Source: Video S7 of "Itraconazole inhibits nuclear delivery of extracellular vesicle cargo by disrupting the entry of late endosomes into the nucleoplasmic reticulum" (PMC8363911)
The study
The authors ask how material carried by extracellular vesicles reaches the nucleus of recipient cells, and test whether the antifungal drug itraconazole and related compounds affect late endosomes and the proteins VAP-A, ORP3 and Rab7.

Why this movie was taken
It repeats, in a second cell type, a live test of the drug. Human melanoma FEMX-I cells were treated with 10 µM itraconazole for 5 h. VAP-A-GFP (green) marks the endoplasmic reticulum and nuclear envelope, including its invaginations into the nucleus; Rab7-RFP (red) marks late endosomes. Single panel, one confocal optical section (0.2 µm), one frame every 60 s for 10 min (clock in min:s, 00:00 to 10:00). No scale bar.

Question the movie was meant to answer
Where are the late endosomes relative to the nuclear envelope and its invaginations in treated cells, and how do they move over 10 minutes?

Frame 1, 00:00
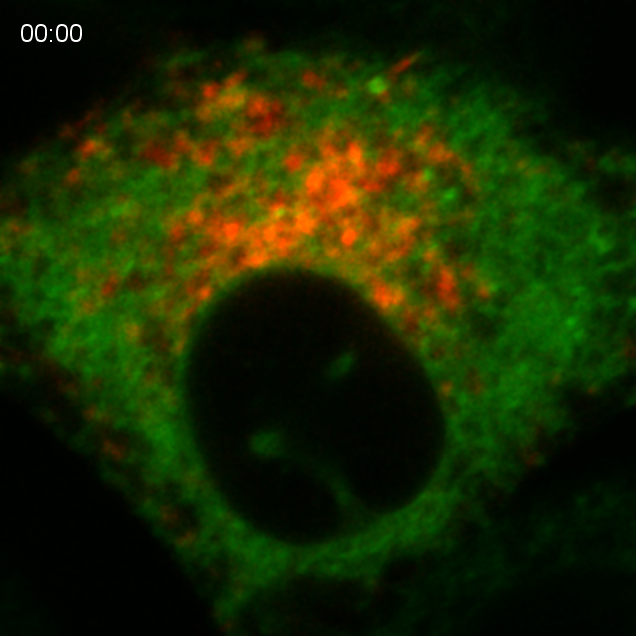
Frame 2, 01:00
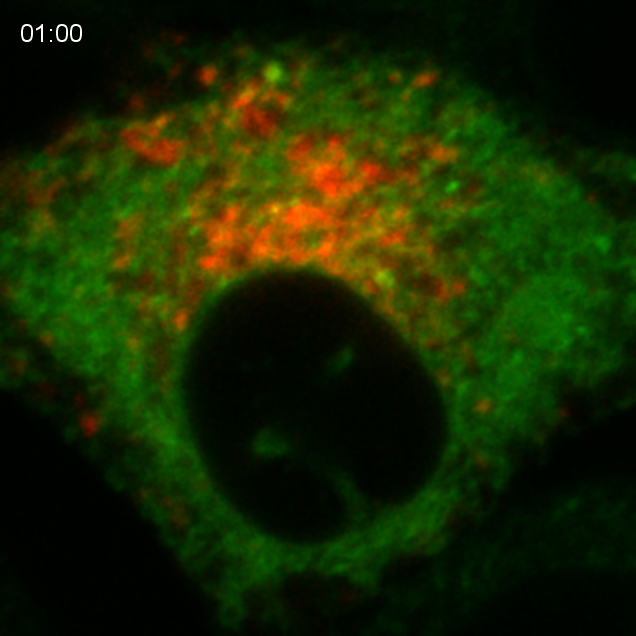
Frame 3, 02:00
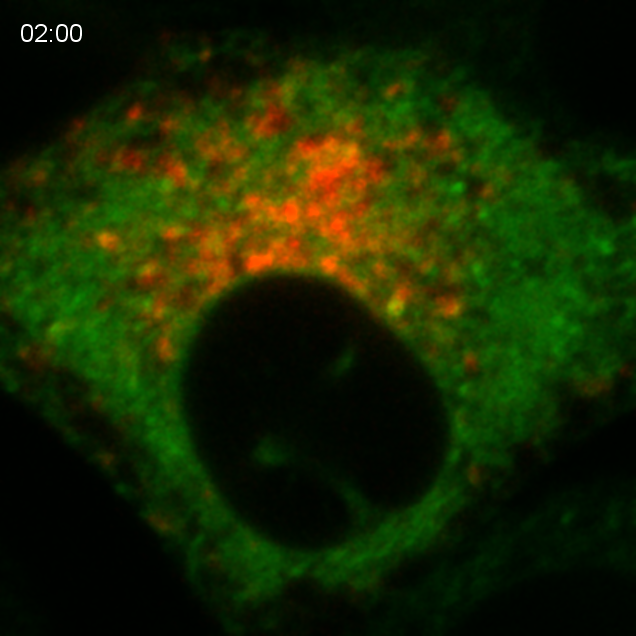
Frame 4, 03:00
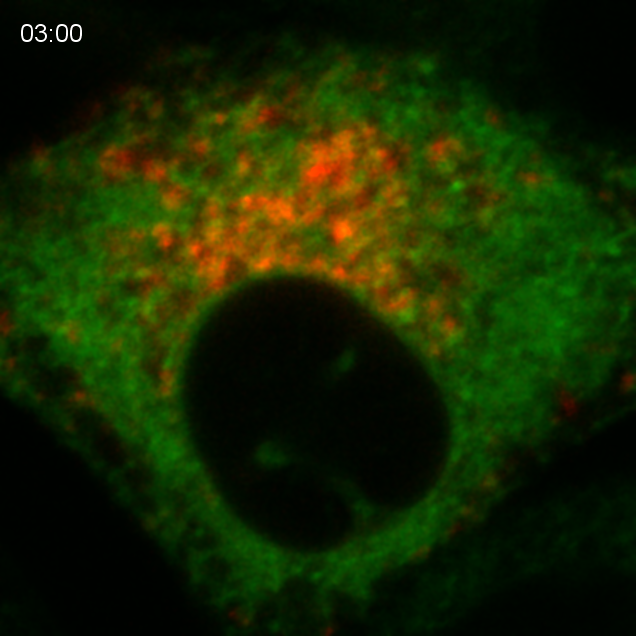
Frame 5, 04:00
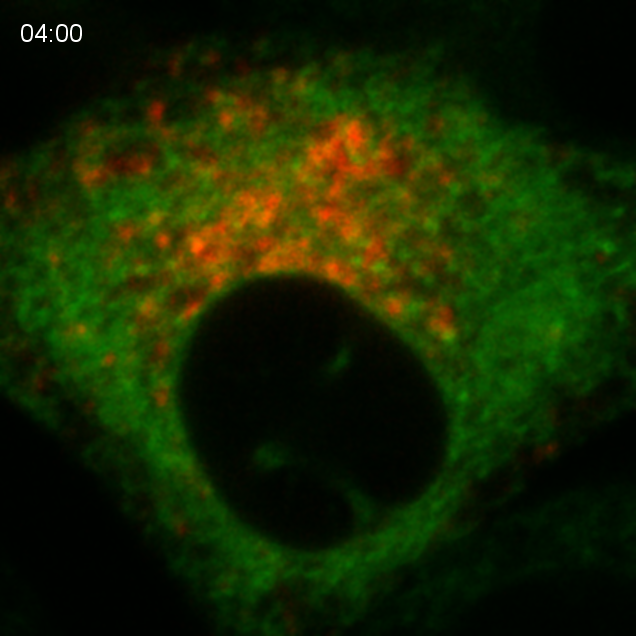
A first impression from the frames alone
The nuclear folds turn together while the nuclear outline and surrounding ER turn much less obviously. Seen: the line joining the curved fold's swelling to the separate patch turns about 17 degrees in ten minutes, almost always in the same sense, and the two structures keep nearly the same spacing. By eye, the long axis of the outline does not clearly turn by the same amount, and the reticulum around it moves little. Established: microtubule motors can rotate nuclei through nuclear envelope linkers in other cells. Inference: either the whole nucleus rotates, or the envelope and its contents slide round while the cytoskeleton holds the outline in shape. The second would mean the nucleus is deformable and its folds can be carried past fixed cytoplasmic endosomes. This matters for the drug question, because rotation alone changes which endosomes face a fold's mouth.

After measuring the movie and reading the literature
Whole nucleus, folds included, slowly rotates together
In one drug-treated melanoma cell the whole nucleus, its outline and internal folds together, turns about 18 degrees in ten minutes while the surrounding endoplasmic reticulum turns much less, which is ordinary nuclear rotation rather than folds sliding inside a fixed outline.

What could not be run comes first: there is no z-stack, chromatin marker or motor inhibition, and this is one cell in one optical section. Cause and drug dependence are therefore untested.

The first reader saw two VAP-A-marked folds turn together in the nucleus while, by eye, the outline did not. The first half holds; the second does not.

In 1 of 1 cell the line joining the fold's swelling to the separate patch turns 18.4 degrees in ten minutes, 10 of 10 steps in one direction, with spacing kept. Interior registration gives 18.3-18.5 degrees, and the fold's mouth moves 18.5 degrees along the rim. The outline turns too: 16.8 degrees, 18.6-19.8 with green-only segmentation, 17.5 by its shape, and 14.4-16.6 with cruder masks. Its steps correlate with those of the folds at 0.81, although two of ten are zero or backward. The outline is only mildly elongated, which probably hid the turn by eye. A lag of a few degrees is possible; an outline that stays put is not.

The reader was right that the reticulum lags. Tracked patches turn 2.5-4.1 degrees and fixed rings 2.5-7.0. Shells parallel to the rim fall from 16.5 degrees at the rim to 1.5 at 16-30 px, and an imposed 20-degree turn is recovered. Stage or whole-cell rotation therefore cannot explain the folds. A thin slip layer is only suggested, because correlations near the rim are low. The nuclear section grows 7.6% and the folds dim, so focus drifts somewhat, but this would hardly turn folds, mouth and outline alike.

None of 5 other movies shows a comparable turn. Three show whole nuclei: DMSO S6 (-0.4 to -4.6 degrees), hydroxy-itraconazole S8 (+1.0 to +3.9) and S2 (+1.1 to +2.0). Two itraconazole SW480 crops, S4 and S5, change by less than 3 degrees. No second whole itraconazole-treated nucleus was measured, and S6 and S8 nuclei are elongated in narrow cells, so this says nothing about the drug.

Figure S5d prints this cell to 360 s, marking folds without Rab7; I found no mention of rotation in text or supplement. Rotation of interphase nuclei is known: PMC11310688 counts turns over 10 degrees and finds fewer in Nesprin-2 mutants. My searches returned little else on the subject, so not finding fold mouths described is weak evidence of novelty.

Verdict: ordinary nuclear rotation, about 88% likely. The practical point is that endosome tracks near folds should be corrected for nuclear rotation.

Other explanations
1. Envelope and folds slide inside an outline held in shape: about 4%. Against: the outline turns by about the same angle. For: outline values down to 14.4 deg leave room for a small lag.
2. Oblique folds and changing focus as the main cause: about 6%. For: area +7.6% and dimming folds. Against: two separate folds, the mouth and the outline would have to imitate one rigid turn, with registration r of at least 0.96 per step. No z-stack to settle it.
3. Whole cell or stage turning: about 2%. For: reticulum does turn a few degrees (up to 7.0 in one ring). Against: it is far below 18 deg with a tracker that recovers imposed turns.
4. Drug effect as the cause: cannot be judged. One whole ICZ-treated nucleus; comparators are single cells, with elongated nuclei in S6 and S8. The SW480 ICZ movies opened (S4, S5) show no comparable turn but are crops.

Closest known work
Nearest opened: PMC11310688. It counts nuclear rotation over 10 deg in time-lapse of cerebellar granule cells (40 wild-type, 38 mutant), finds it reduced in Nesprin-2 mutants, and cites Wu et al. 2018 for kinesin-1-driven nuclear rotation. Same: whole interphase nucleus rotates by a comparable angle. Differs: mouse neurons, no invaginations or reticulum followed. What is left as new: only that invagination mouths are carried round past slower reticulum, in 1 cell.
PMC5362417 (opened): same group, late endosomes in invaginations incl. FEMX-I work; no rotation passage returned.
PMC9243388 (opened): nucleoplasmic reticulum review; no nuclear-rotation passage returned.
PMC3296292 (opened): nesprin review; no match for rotation.
From memory, not opened and not returned by searches: dynein-driven rotation in motile fibroblasts; actomyosin-driven nuclear rotation.

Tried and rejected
Sliding inside a fixed outline: rejected by outline fits. Whole-cell rotation: rejected by reticulum tracking with a synthetic control. Rab7 shells: correlations 0.13-0.38 with erratic steps, discarded. Ellipse fits in other movies: S6 unstable because the fold splits the nucleus, S8 nucleus not found, s010 unstable in the last two frames; replaced by rigid registration, which is window-dependent by up to about 4 deg. Patch's own long axis: noisy, 53.6-69.8 deg, +9 net, not used. Correction on checking: my first version called s010 itraconazole-treated; Figure 5d shows it is hydroxy-itraconazole, so I opened s003, which matches the ICZ fold of Figure S5a.

